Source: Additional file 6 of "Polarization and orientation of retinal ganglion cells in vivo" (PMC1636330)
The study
The authors use 4D confocal microscopy in living zebrafish embryos to follow retinal ganglion cells (RGCs) as they differentiate within the retinal neuroepithelium, and ask what sets where the axon forms. They compare this with RGCs in dissociated culture and in mutants with disturbed neuroepithelial polarity.

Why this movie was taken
It is part of the work following apical components and the centrosome in differentiating RGCs. No mutation or morpholino is mentioned for this embryo. GFP-zcentrin (green, injected mRNA, expressed ubiquitously) marks centrosomes; strongly expressing cells can also give diffuse cytoplasmic green. Ath5:gap-RFP (red, injected DNA, mosaic) marks the membranes of cells in which the ath5 promoter is active, including differentiating RGCs. Single panel; the first frame labels the apical (top) and basal (bottom) sides, with dashed outlines and two blue arrowheads that the caption does not explain. Recording starts at 32 h after fertilization; the printed clock runs from 0 to 255 min over 52 frames (about 5 min apart). Scale bar 30 µm. Images are probably projections of a confocal stack.

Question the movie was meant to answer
Where is the centrosome in RGCs as they differentiate, and does its position change over time?

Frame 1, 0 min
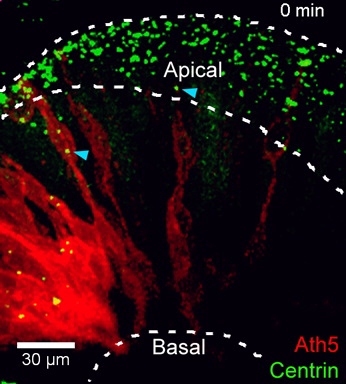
The zebrafish retina at 32 h is a neuroepithelium whose progenitors span its full depth, anchoring their centrosomes at the apical surface while their nuclei travel up and down. From other work, newborn RGCs move their somata basally, trail an apical process that later retracts, and send an axon along the basal surface toward the optic nerve head. In some cultured neurons the centrosome lies near the site of axon outgrowth, so the movie asks whether RGC centrosomes stay apical or move basally as the cells differentiate.

Most centrosomes here, marked by GFP-centrin, crowd the apical zone, as expected of a polarized epithelium; the zone's depth probably reflects a curved apical surface seen obliquely in projection. Several Ath5-positive cells are still slender and radial, reaching toward both surfaces. One arrowhead marks a centrosome above the central cell, apparently at its apical tip; the other marks one well below the apical band, within an Ath5-positive profile, perhaps travelling with a retracting process.

A dense basal group of strongly Ath5-positive cells is probably more advanced RGCs. Centrin spots overlie it far from the apical surface, suggesting that some centrosomes have already left, although overlap in a projection cannot assign each spot to a cell. No axon can be traced individually.

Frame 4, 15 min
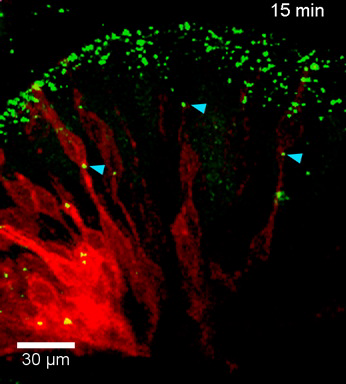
The tracked centrosomes largely hold their places within their cells over these 15 minutes. The marked spots do move basally on screen, but the Ath5-positive cells and the basal centrin spots shift a similar way by up to about 10 µm, so most of this is tissue or embryo drift rather than centrosome transport. The central centrosome still sits above the swollen part of its cell, at the end of a thin apical process. The leftmost one stays where an Ath5-positive swelling narrows into a thin basal process.

A third centrosome, now marked in the rightmost cell, occupies a similar junction, with a second swelling lying further basally. Each junction could be the basal side of the upper soma, or the apical process tip of a more basal RGC overlapping another cell. My earlier suggestion of travel with a retracting process is therefore not yet supported. A larger centrin-positive patch appears abruptly beside this right process; it may belong to a neighbour that drifted into the imaged volume.

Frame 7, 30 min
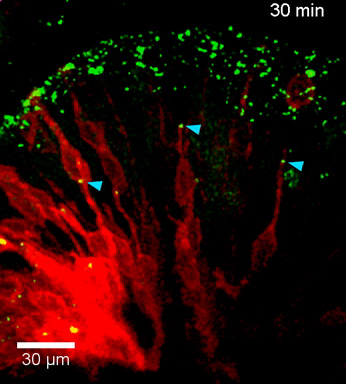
The paired profile on the right now resolves into two Ath5-positive cells doing opposite things. The upper one pulls its soma rapidly toward the apical surface and rounds up there, separating from the process below. This is the behaviour expected of a progenitor entering mitosis, and in other work *ath5* switches on around the last division before RGC fate. Centrin spots lie over it, but spindle poles cannot be told from neighbouring centrosomes.

The marked centrosome does not follow that cell. It stays at or just below the tip of the thin apical process of the more basal cell, probably a young RGC that has detached from the apical surface. The leftmost junction may be a similar overlap, but remains unresolved.

The central centrosome also keeps to its process tip, approaching its soma by only a few micrometres, so most of its basal shift is still shared with neighbours. The larger centrin patch climbs about 10 µm apically, then stalls and separates from the process, so it is probably outside this RGC.

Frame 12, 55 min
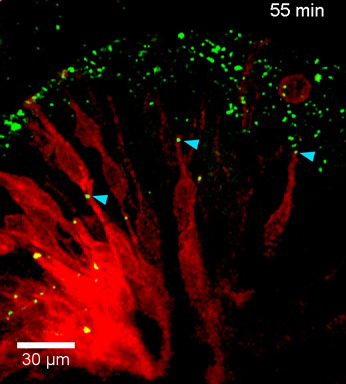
Several young RGCs are now probably retracting their apical processes, with the centrosome carried at or near the tip. The clearest case is in the basal group, where a centrin spot travels about 18 µm toward the Ath5-positive mass and ends at the blunt tip of a strong process that earlier reached the field's edge. Deep basal spots shift sideways by only 3–7 µm and the apical band barely moves, so drift alone cannot explain this.

The leftmost marked centrosome and its unmarked neighbour descend about 8 and 13 µm, leaving their overlying somata behind. This favours process tips of more basal cells and revives my first suggestion of retraction.

The central soma and centrosome descend together, past a nearly stationary spot. On the right, the soma instead shifts apically, shortening its process, while the centrosome stays apical to it.

The apical round cell stays undivided; mitosis remains unproven.

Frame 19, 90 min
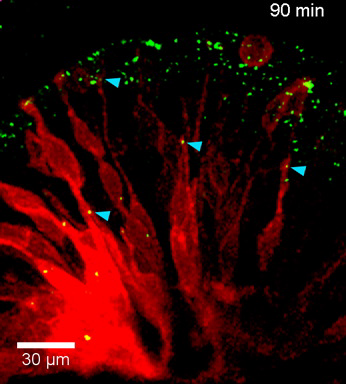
At the apical surface, one Ath5-positive cell divides while its neighbour rounds up. The round cell shows a band across its middle at about 60 min and becomes two equal round profiles by 65–70 min, which lengthen basally by 90 min. One body splitting into two this way makes cell division the best reading, confirming my tentative mitosis, although chromosomes are unlabelled. Today's round cell is the slender neighbour, which shortens into an oval by 70 min and is round by 75–80 min.

Basally, retraction is uneven. The leftmost marked centrosome descends about 10 µm by 70 min, then slips back slightly and almost stops. The basal-group centrosome moves roughly 9 µm farther in, staying at its process tip; a deep spot shifts only 4 µm, so drift explains part of this. The right centrosome descends about 9 µm, mostly after 70 min, and its soma descends too, reversing its earlier apical shift. The central centrosome barely moves.

A newly marked centrosome lies among the apical spots at the end of a long, thin Ath5-positive process, so this cell probably has not yet detached.

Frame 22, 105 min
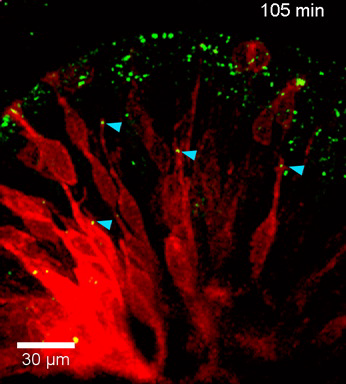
The newly marked young RGC is now withdrawing its apical attachment. Its centrosome leaves the apical spots within the first 5 minutes and descends about 22 µm by 105 min, staying at the tip of the shortening Ath5-positive process. The other marked centrosomes shift basally by about 5 µm or less, so drift explains little of this. The first step, about 10 µm, is the largest, perhaps because releasing the apical junctions frees stored tension; motors or actomyosin could sustain the rest. The centrosome therefore travels with the retracting tip rather than running ahead to the basal pole.

The leftmost marked centrosome now sits on a short stub beside the upper cell's basal process, strengthening its assignment to a deeper cell. A thin hooked protrusion, probably filopodial, appears beside that basal process.

At the apical surface, the round cell divides: paired profiles appear by 100 min, and a membrane partition roughly perpendicular to the surface separates them by 105 min. The earlier pair separates into two distinct somata, supporting a division there too.

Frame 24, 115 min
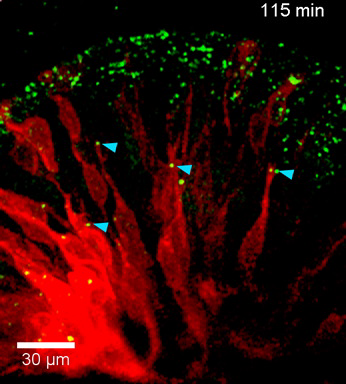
Retraction with the centrosome at the tip is now spreading from the newest RGC to the central one. The newest cell's centrosome descends another 11 µm, fastest after 110 min, still capping the shortening process. The central centrosome drops about 8 µm toward somata that do not descend with it, so this is retraction rather than soma movement. Deep basal spots shift sideways by only 3–4 µm, which excludes a shared basal drift. The leftmost and right centrosomes mostly follow that sideways shift, so the cells pause and advance independently. The larger centrin spot that appears beside the central cell by 115 min is of uncertain ownership.

Meanwhile the large Ath5-positive cell at the left pulls its soma about 10 µm apically, and its basal process thins to a thread. It may be a progenitor approaching division. The thick, forked process tip below it probably belongs to a deeper RGC.

The dividing apical cell loses its round shape by 115 min, with slender profiles now reaching basally, probably its daughters re-elongating.

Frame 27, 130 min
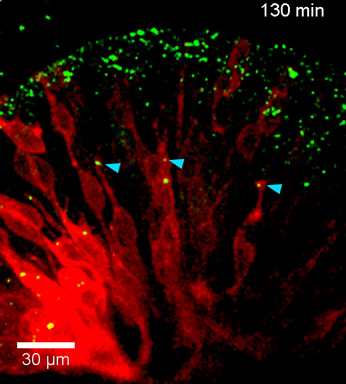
Retraction continues cell by cell, and in the basal group it is nearly finished. The centrosome there descends about 4–5 µm and now sits at the blunt apical edge of a broad Ath5-positive profile, probably its soma, so it has not crossed to the basal, axon-forming side. The newest RGC's centrosome descends another 10 µm, each 5-min step smaller than the last, with faint protrusions around the tip at 125 min.

The right centrosome drops about 7 µm while its process bends and swells partway along, perhaps membrane and cytoplasm accumulating as it shortens. The central centrosome makes no net basal progress: it dips, then rises, partly with the larger spot beside it, so its retraction has paused. An unmarked centrosome in the left basal group also caps a slender process.

The large left cell withdraws its basal end about 10 µm apically, exposing a dimmer cell below that continues into the thread. That thread may therefore belong to the dimmer cell, contrary to my earlier assignment.

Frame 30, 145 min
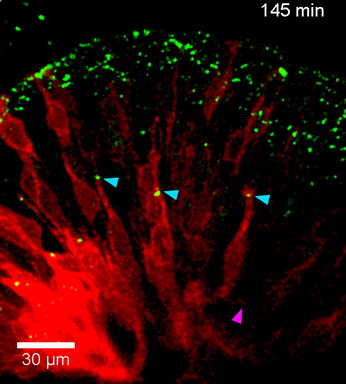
A young RGC on the right now seems to show both ends of its polarity. Its centrosome descends about 5–6 µm, still capping the apical process, while the process straightens and the bead along it disappears, probably absorbed into the thickening shaft. A new arrowhead at 140 min points near the basal end. In the study's companion Par3 movie the matching arrowhead marks an axon tip, so this is probably where the axon emerges, but only a short basal foot can be seen here. If an axon forms there, the centrosome lies at the opposite end.

The central centrosome resumes its descent, about 9 µm in the first 5 min, then slower, until it overlaps the larger spot by 145 min. That spot descends only about 7 µm, so the two may belong to one cell or to overlapping cells. The newest RGC's centrosome, now the left marked one, drops about 8 µm at its process tip. Most neighbours instead share a sideways drift of about 5 µm.

The large left cell regains a tapered basal end without rounding up, which weakens my suggestion that it was approaching division.

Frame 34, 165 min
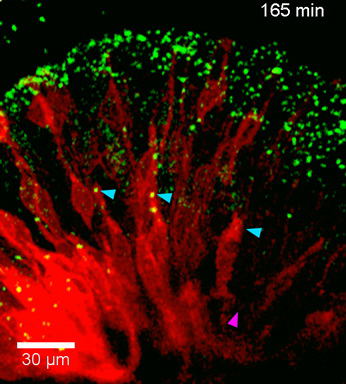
The right RGC has now almost completed apical retraction. Its centrosome drops about 2 µm, then roughly 9 µm between 150 and 155 min, and stays near the tip through 160 min. By 165 min the process is a blunt shoulder on the soma, with the centrosome faint but still traceable inside it. The soma's basal end barely moves, so the process shortens onto the cell body, perhaps by actomyosin contraction. The basal side marked by the newer arrowhead carries only a short, spreading foot and no traceable axon.

The central marked centrosome, dimmer through 155–160 min, stays nearly still while the brighter spot moves about 8 µm basally past it. This separation favours two overlapping cells. A third spot approaches from the apical side, travels about 12 µm, mostly by 155 min, then stops. In the left basal group, an unmarked centrosome slides basally along its slender process, mainly after 155 min. The left marked centrosome advances, then partly rebounds.

The denser centrin signal at 165 min probably reflects brighter imaging, not new centrosomes.

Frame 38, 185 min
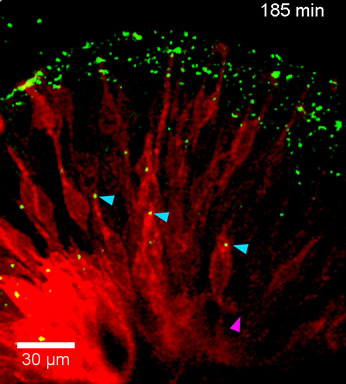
The right RGC has now drawn its former apical process into a compact, spindle-shaped cell body, and a thin process appears at its opposite pole. Its apical end moves basally by roughly 8–10 µm while its basal pole barely moves. The centrosome, faint until 180 min and clear again at 185 min, descends with that end and sits just inside it, below a residual apical thread, so completing retraction has not brought it to the basal pole. From 170 min a process about 9–12 µm long bends sideways from the basal pole toward the newer arrowhead. It is probably the young axon, forming opposite the centrosome, although neighbouring membranes overlap and a short uncommitted neurite is possible.

The central marked centrosome descends about 9 µm in shrinking steps, then stops after 180 min. The spot below advances farther, though it is faint at 185 min, again favouring two cells. The third spot descends about 11 µm by 180 min, then partly rebounds. The left marked centrosome shifts only about 3 µm, still capping a thin process.

The apical centrin band thins by 185 min, probably from dimmer imaging rather than centrosome loss.

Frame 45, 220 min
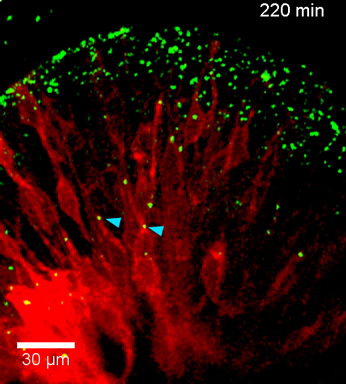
Another young RGC now withdraws its apical attachment, repeating the sequence seen in earlier cells. Its long central process still reaches the apical zone at 200 min, then shortens by roughly 25 µm, mostly after 210 min, with a centrosome at its tip. The nearly stationary apical band rules out bulk drift.

The left marked centrosome descends about 11 µm, mostly after 200 min, while the neighbouring soma barely shifts basally, so this process is still retracting. The central marked centrosome gains about 7 µm; the third spot travels about 18 µm toward it, again suggesting overlapping cells advancing independently. On the far right, a centrosome becomes visible by 210 min at the apical tip of a slender Ath5-positive cell.

The fully retracted right RGC keeps its centrosome beneath a membrane-rich apical cap at every step, while its probable axon is clearest at 200–210 min: a thin process about 13–16 µm long that leaves the basal pole and turns sideways. By 220 min its far end meets a faint neighbour, so its tip is lost. Centrosome and probable axon therefore lie at opposite poles of the same cell. This agrees with other work, in which RGC centrosomes stay apical while axons extend basally in vivo (PMC3087191).

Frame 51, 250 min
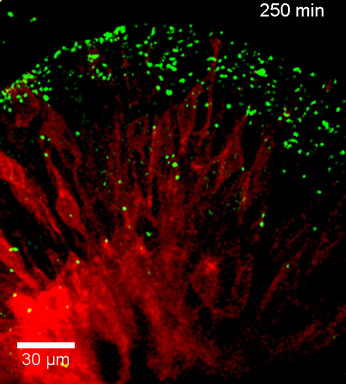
Young RGCs keep drawing their apical processes toward their somata, each with its centrosome at the tip. The left marked centrosome descends about 12 µm in fairly even steps, ending on a short peak at the edge of the basal group; deep tissue and the upper neighbouring soma shift basally only about 4–6 µm, so at least part of this is retraction. The central marked centrosome descends about 8 µm by 240 min, then becomes hard to resolve on a blunt membrane shoulder. The third spot ends in an Ath5-poor gap, so it probably belongs to an unlabelled cell. The long central process shortens another 13 µm, its centrosome still at the tip.

The upper neighbouring RGC, whose process still reached the apical somata at 220 min, now pulls that process free. A centrin spot at its end descends about 12 µm between 240 and 250 min, while its soma hardly moves, and by 250 min caps a separate, tapering tip. Nearby, an apical Ath5-positive cell looks rounder, perhaps before mitosis.

The retracted right RGC keeps its membrane-rich apical cap, with the centrosome inside it through 245 min; at 250 min it drops out of view. The basal neck persists, but the probable axon cannot be followed beyond it among faint neighbours.

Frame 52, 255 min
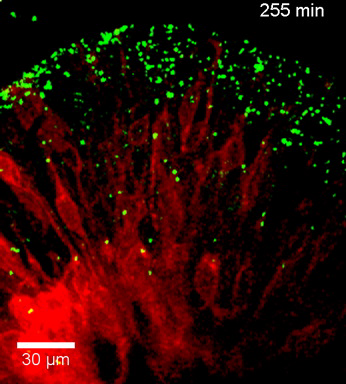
The young RGCs finish the recording still at different stages of apical retraction. The long central process carries its centrosome another 4 µm basally, while a deep spot barely moves, so a small retraction step is likely. Membrane now also reaches above that centrosome, probably from an overlapping neighbour. The left marked centrosome holds at its process tip, moving only about 1 µm, so it shows no clear further retraction. Above it, the neighbouring RGC's centrosome descends another 3 µm with the process tip it caps.

In the retracted right RGC, a centrin spot is visible again within the membrane-rich apical cap, where the cell's centrosome lay until 245 min. It is therefore very probably the same one, still opposite the basal neck and the probable axon.

The rounded apical cell at the left becomes angular and basally tapered, without clear daughters, so my mitosis suggestion is not supported.

Overall, RGC centrosomes do move basally, but mainly with retracting apical tips. They do not visibly lead toward the basal side, and in the right RGC the centrosome stays apical while a probable axon forms at the other pole.

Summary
The retinal neuroepithelium keeps most centrosomes near its apical surface, while Ath5-positive young RGCs detach from that surface one by one. In each clear case the centrosome leaves at or near the tip of the shortening apical process. Retraction is under way by 55 min. One newly marked cell leaves the apical zone soon after 90 min, and its centrosome descends about 22 µm by 105 min. The right RGC gives the fullest sequence. Its long process still carries the centrosome at its tip at 130 min, then shortens onto the soma by 165–185 min. From 170 min a thin process, probably the young axon, bends away from its basal pole and is about 13–16 µm long at 200–210 min. The centrosome stays beneath a membrane-rich apical cap throughout, and is seen there again at 255 min. Other cells pause, advance or begin retracting later, including one after 200 min and another after 235 min. At the apical surface, other Ath5-positive cells round up and divide, by 65 and 105 min. No force-generating protein is labelled. In other work, RGC somata move basally with apical microtubules and an attached basal process, while the centrosome stays behind the nucleus (PMC5767219).

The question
The movie largely answers this. The centrosome does change position: it moves basally through the tissue as the apical process retracts. Within the RGC it stays apical to the soma, and in no clearly followed cell does it move to the basal pole. The 55, 130 and 185 min frames show this best in the right RGC, 90–105 min shows a rapid detachment, and 200–210 min shows the centrosome and the probable axon at opposite poles of one cell. The same arrangement was found in other RGCs in vivo, whereas in cultured RGCs the centrosome moves about and shows no fixed relation to the axon (PMC3087191). What remains uncertain is the axon itself: after 215 min its tip merges with faint neighbours, and no long shaft is followed. Overlap in projection also leaves many basal-group centrosomes unassigned, so a later basal move in those cells cannot be excluded.

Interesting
1. Retraction is uneven. One process withdraws about 10 µm in its first 5 min, while neighbouring processes pause. Release of junctional tension followed by slower contraction could explain this (uneven timing: confident; mechanism: a guess). Laser cutting of attached processes, junction and myosin reporters, and acute myosin or microtubule inhibition would test it.

2. The right process forms a bead at 130 min, and the retracted cell later has a membrane-rich apical cap with the centrosome inside it. Retrieved apical membrane may collect there, perhaps marking a future dendritic side (cap: confident; meaning: speculative). Imaging Par3, recycling endosomes and membrane together until dendrites form would test it.

3. Two Ath5-positive cells round up apically and split into paired profiles by 65 and 105 min, so the promoter is active before a division (fairly confident). In other work Ath5-expressing progenitors divide to give one RGC, and the sister usually divides again (PMC3485567). The rounded cell near 250 min gave no clear daughters, so rounding alone is weak evidence. A histone reporter with lineage tracking would show chromosome segregation and whether each daughter becomes an RGC.

